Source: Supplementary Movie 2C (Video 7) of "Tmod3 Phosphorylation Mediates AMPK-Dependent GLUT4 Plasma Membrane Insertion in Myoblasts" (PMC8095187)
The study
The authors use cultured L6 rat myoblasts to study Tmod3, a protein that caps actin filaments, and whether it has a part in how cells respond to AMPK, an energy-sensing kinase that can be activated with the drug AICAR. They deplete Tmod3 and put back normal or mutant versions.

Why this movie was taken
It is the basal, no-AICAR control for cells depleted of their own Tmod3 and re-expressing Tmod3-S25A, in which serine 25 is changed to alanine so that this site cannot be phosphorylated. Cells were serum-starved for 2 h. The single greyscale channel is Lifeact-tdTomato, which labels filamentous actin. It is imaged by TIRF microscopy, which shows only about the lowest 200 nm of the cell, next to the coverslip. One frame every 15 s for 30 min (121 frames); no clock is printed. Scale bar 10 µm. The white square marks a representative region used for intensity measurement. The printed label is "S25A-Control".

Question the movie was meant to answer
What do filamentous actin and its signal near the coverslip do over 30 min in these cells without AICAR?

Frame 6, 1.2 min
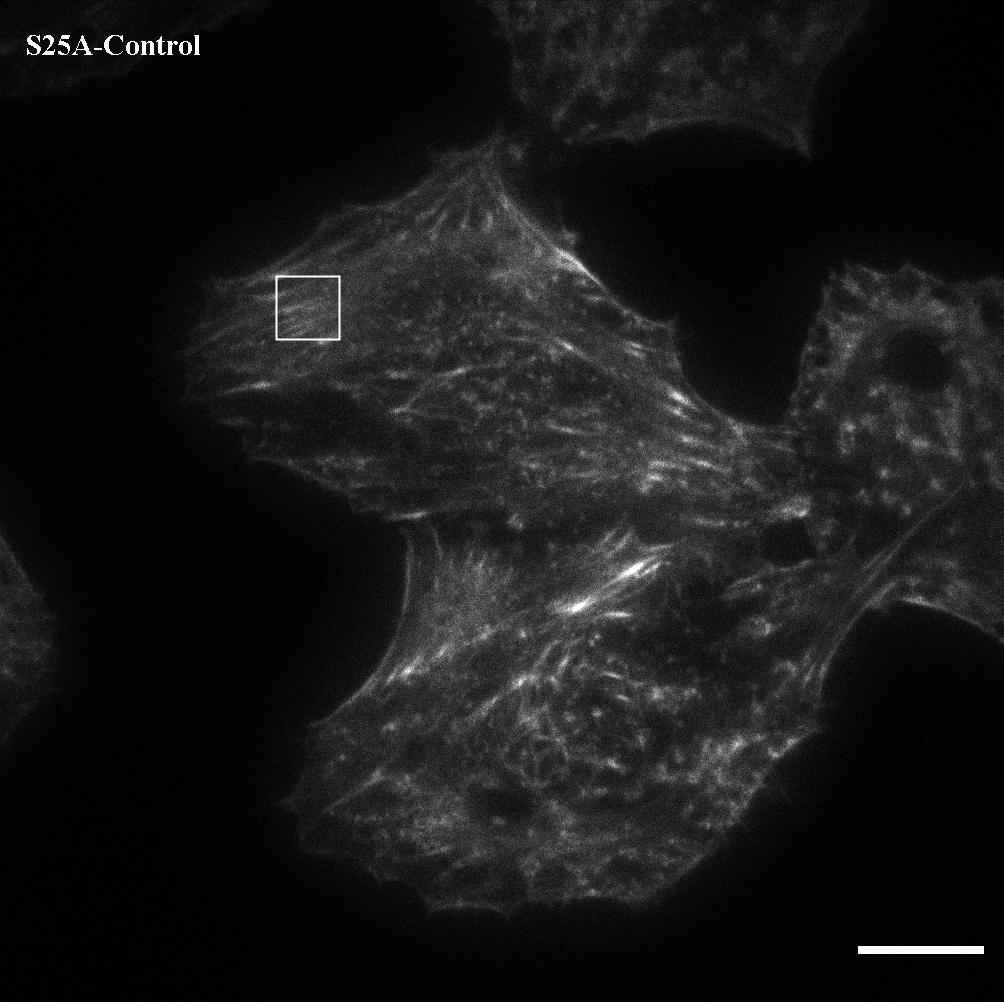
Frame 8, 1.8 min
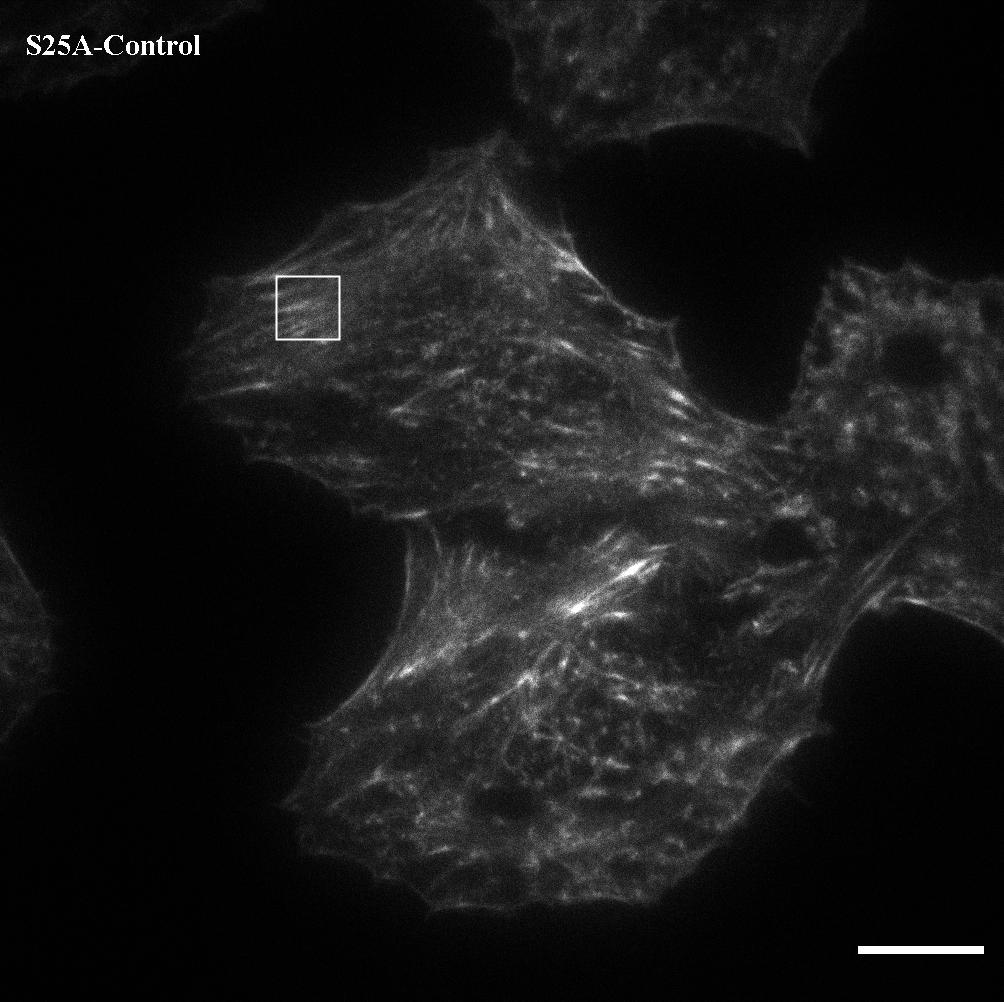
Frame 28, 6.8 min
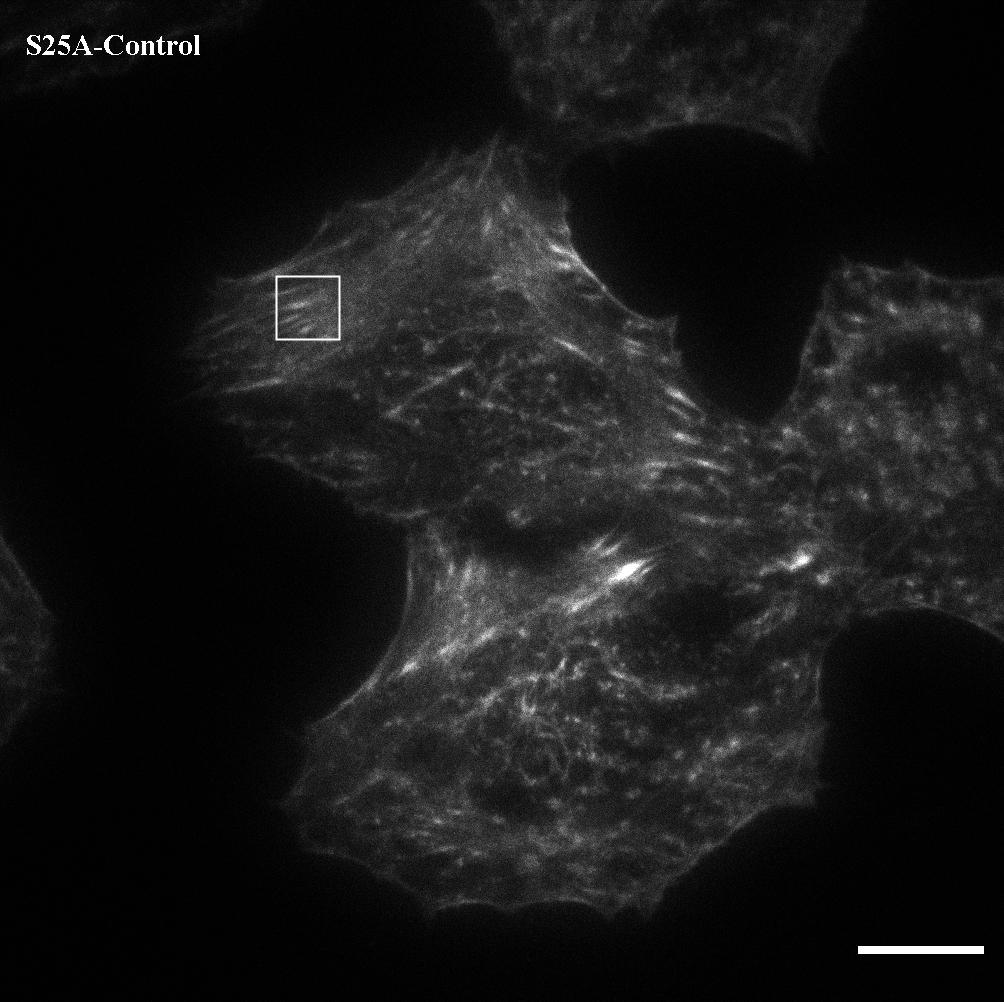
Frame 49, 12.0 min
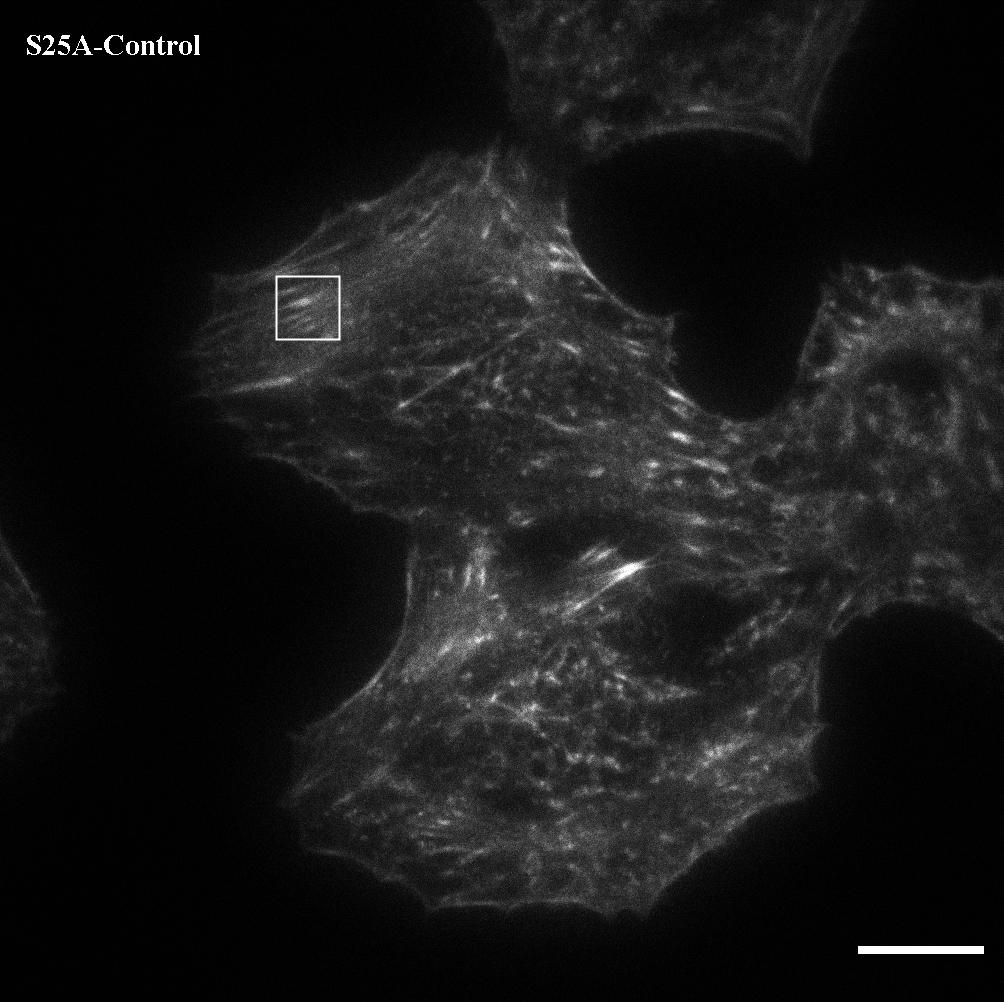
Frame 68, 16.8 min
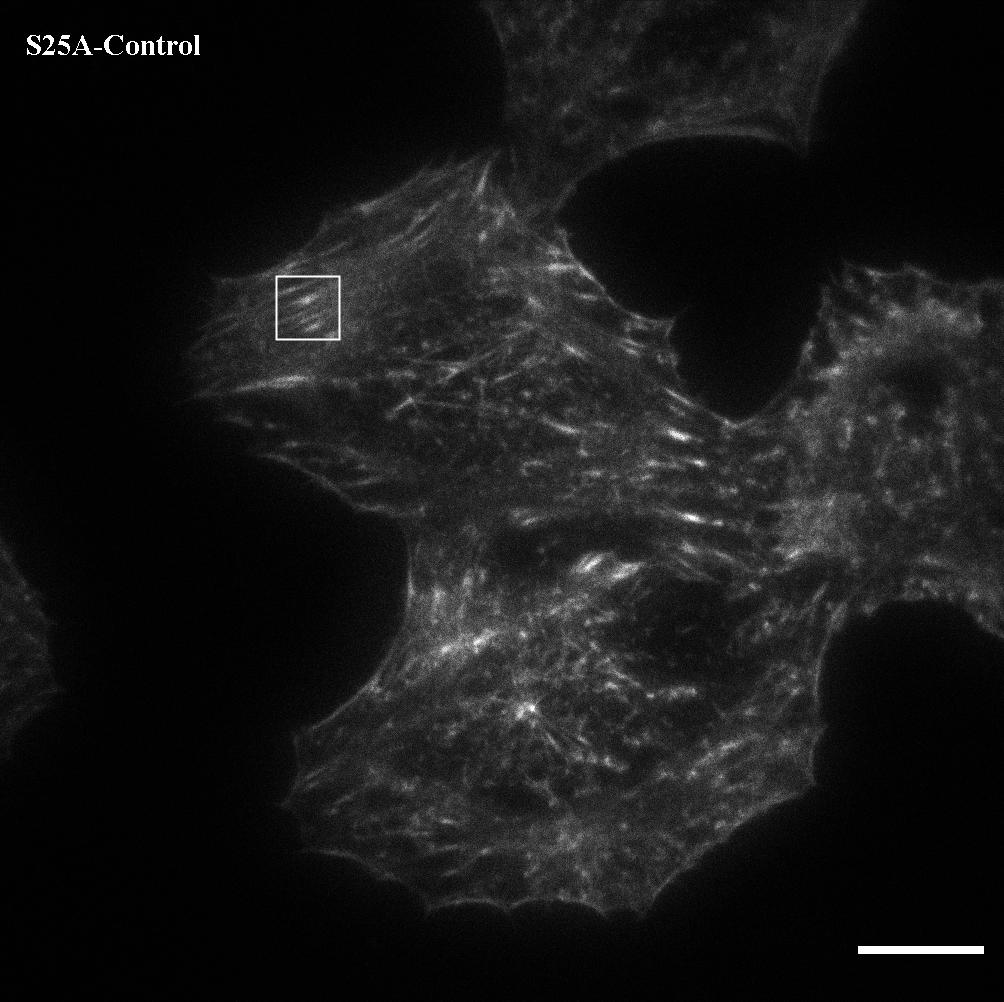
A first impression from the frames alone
A compact actin cluster appears to travel about 5 µm along the cell-cell border at roughly 0.7 µm/min. A Lifeact-rich cluster above the neck bars is near the outer concave margin at 7.5 min. In successive sampled frames it lies steadily further along the border (8.5, 10.2, 12.0, 13.5, 14.5 min), then disperses. My estimate from the scale bar is about 5 µm in 7 min. The brightest bundle stays at one height in the kymograph, so stage drift does not explain the shift. The notes treated this material as bars that formed and broke up in place. A moving cluster could be a ruffle sliding along the contact, a sliding adhesion pulled by myosin, or a slow assembly front. The speed is in the range often reported for actomyosin flow, but serial replacement of neighbouring patches would look similar at this sampling.

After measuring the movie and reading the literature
Actin patch glides along a cell-cell border
In one pair of touching, unstimulated muscle precursor cells, a bright patch of actin moved smoothly about 4.6 µm along their border in about seven minutes while nearby actin bars stayed in place, which looks more like a travelling zone of brightening than one lump being dragged.

The reader saw a real event. In unstimulated L6 myoblasts carrying Tmod3-S25A, a bright Lifeact patch appears at about 7 min where the lower cell's neck meets the edge of the upper cell. It glides along the dark gap between them until about 15 min, then fades. At the full 15-s rate it draws one unbroken oblique streak. Its centroid moves about 4.6 µm in 7.25 min, at 0.69 µm/min. Drift is negligible, and the nearby edge and bars hold their places.

The reader's cluster is really two things. Three of three upright bars in its lower part stay fixed while they brighten. Above them a looser patch truly shifts. Fine texture in the bars does not travel at all; in the patch it lags behind the envelope, between a simulated static texture and a simulated rigid body, though coarser texture travels more. A sliding adhesion carrying everything is therefore out; partial flow of the upper patch is not.

The best reading, about 65%, is a local zone of actin assembly, a small lamellipodium or ventral wave, moving along the border. Three results go against stronger versions. The first two bars brighten before the patch arrives and peak out of order; only their fading is in order. The swept strip ends 14-18% brighter, but 18% of comparable boxes elsewhere do as much. The gap edge ends about 1.1 µm further right than its early average, yet no further than in frame 1, and its larger advance during passage may just be the patch's glow. So gap closure is not shown. Mechanism, owner cell and vertical movement are untested: there is one label and no inhibitor.

A second cluster in the same movie glides the other way at 0.67 µm/min, giving two in one movie. None of five other movies shows one gliding along a cell-cell border, though few have such a border and the detector is imperfect. Two show bright fronts at growing free edges, including Tmod3-depleted cells, so nothing ties this to S25A.

The paper measures only region intensities; Figure 5 and Supplementary Figure 5 do not report travelling patches. The nearest opened paper describes ventral F-actin waves of similar area and lifetime at 1.61±1.06 µm/min that propagate over stationary material. Small lamellipodia at endothelial junctions are also known. What remains new is only the setting, a gapped myoblast border, in one movie. Interest is low to modest.

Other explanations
1. Bodily transport of the upper patch (actomyosin flow, sliding material): about 15%. For: smooth track, rightward texture drift. Against: drift is under the envelope speed at fine scale and 3 of 3 bars are static. A sliding adhesion carrying the whole cluster is excluded by the bars. 2. Dorsal ruffle or membrane dipping into the TIRF field along the contact: about 16%. For: TIRF mixes height and actin amount; swept-zone brightening is not exceptional. Against: static bars share the brightening; no direct test. 3. Independent patches switching by chance: about 3%. Against: continuous streak, R2 0.987. For: the bars rose before the patch came. 4. Drift, focus, repeated frames or display: below 1%. An effect of Tmod3-S25A is not testable: one movie per condition.

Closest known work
Nearest: PMC3206032 (opened, passages), ventral adhesive F-actin waves by TIRF in U2OS, B16 melanoma and fibroblasts: >30% brighter, >1.5 µm2, lifetime 1-15 min, 1.61±1.06 µm/min, propagating over stationary material. Same: size, lifetime, brightness, speed within one SD. Differs: defined as independent of the cell edge; no myoblasts. PMC7815704 (opened, passages): junction-associated intermittent lamellipodia, 1-5 µm, at endothelial contacts, closing gaps; same size and setting, but VE-cadherin based and no lateral glide in the passages read. PMC6119192 (opened, passages): junction-based lamellipodia in zebrafish endothelium, median duration 6 min. PMC8185649 (opened, passages): WAVE complex waves at lamellipodial edges, proposed lateral spread. PMC10173786 (search hit only): lamellipodia-like protrusions at epithelial junctions. Left as new: only the place, a myoblast border with a gap. The literature search was limited.

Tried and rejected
Net gap closure: not supported after a null-box test and multi-threshold edge tracking; at threshold 30 the edge was already at 521-523 px in the first two samples. My first 25-30% brightening figure from selected columns shrank to 14-18% over the whole box. Bars lighting strictly in turn: not supported for the first two bars. First texture test was biased to zero by temporal smoothing, redone. A whole-box dark-edge measure was uninformative. A bright burst at 21-24 min near (675, 578) has no steady motion (R2 0.21). Detector movers in S25D-Control and S25A-AICAR lie on long edge fibres, not the same structure. The detector found no movers in Scrambled, shTmod3 and WT controls but missed the shTmod3 protrusion seen by eye.

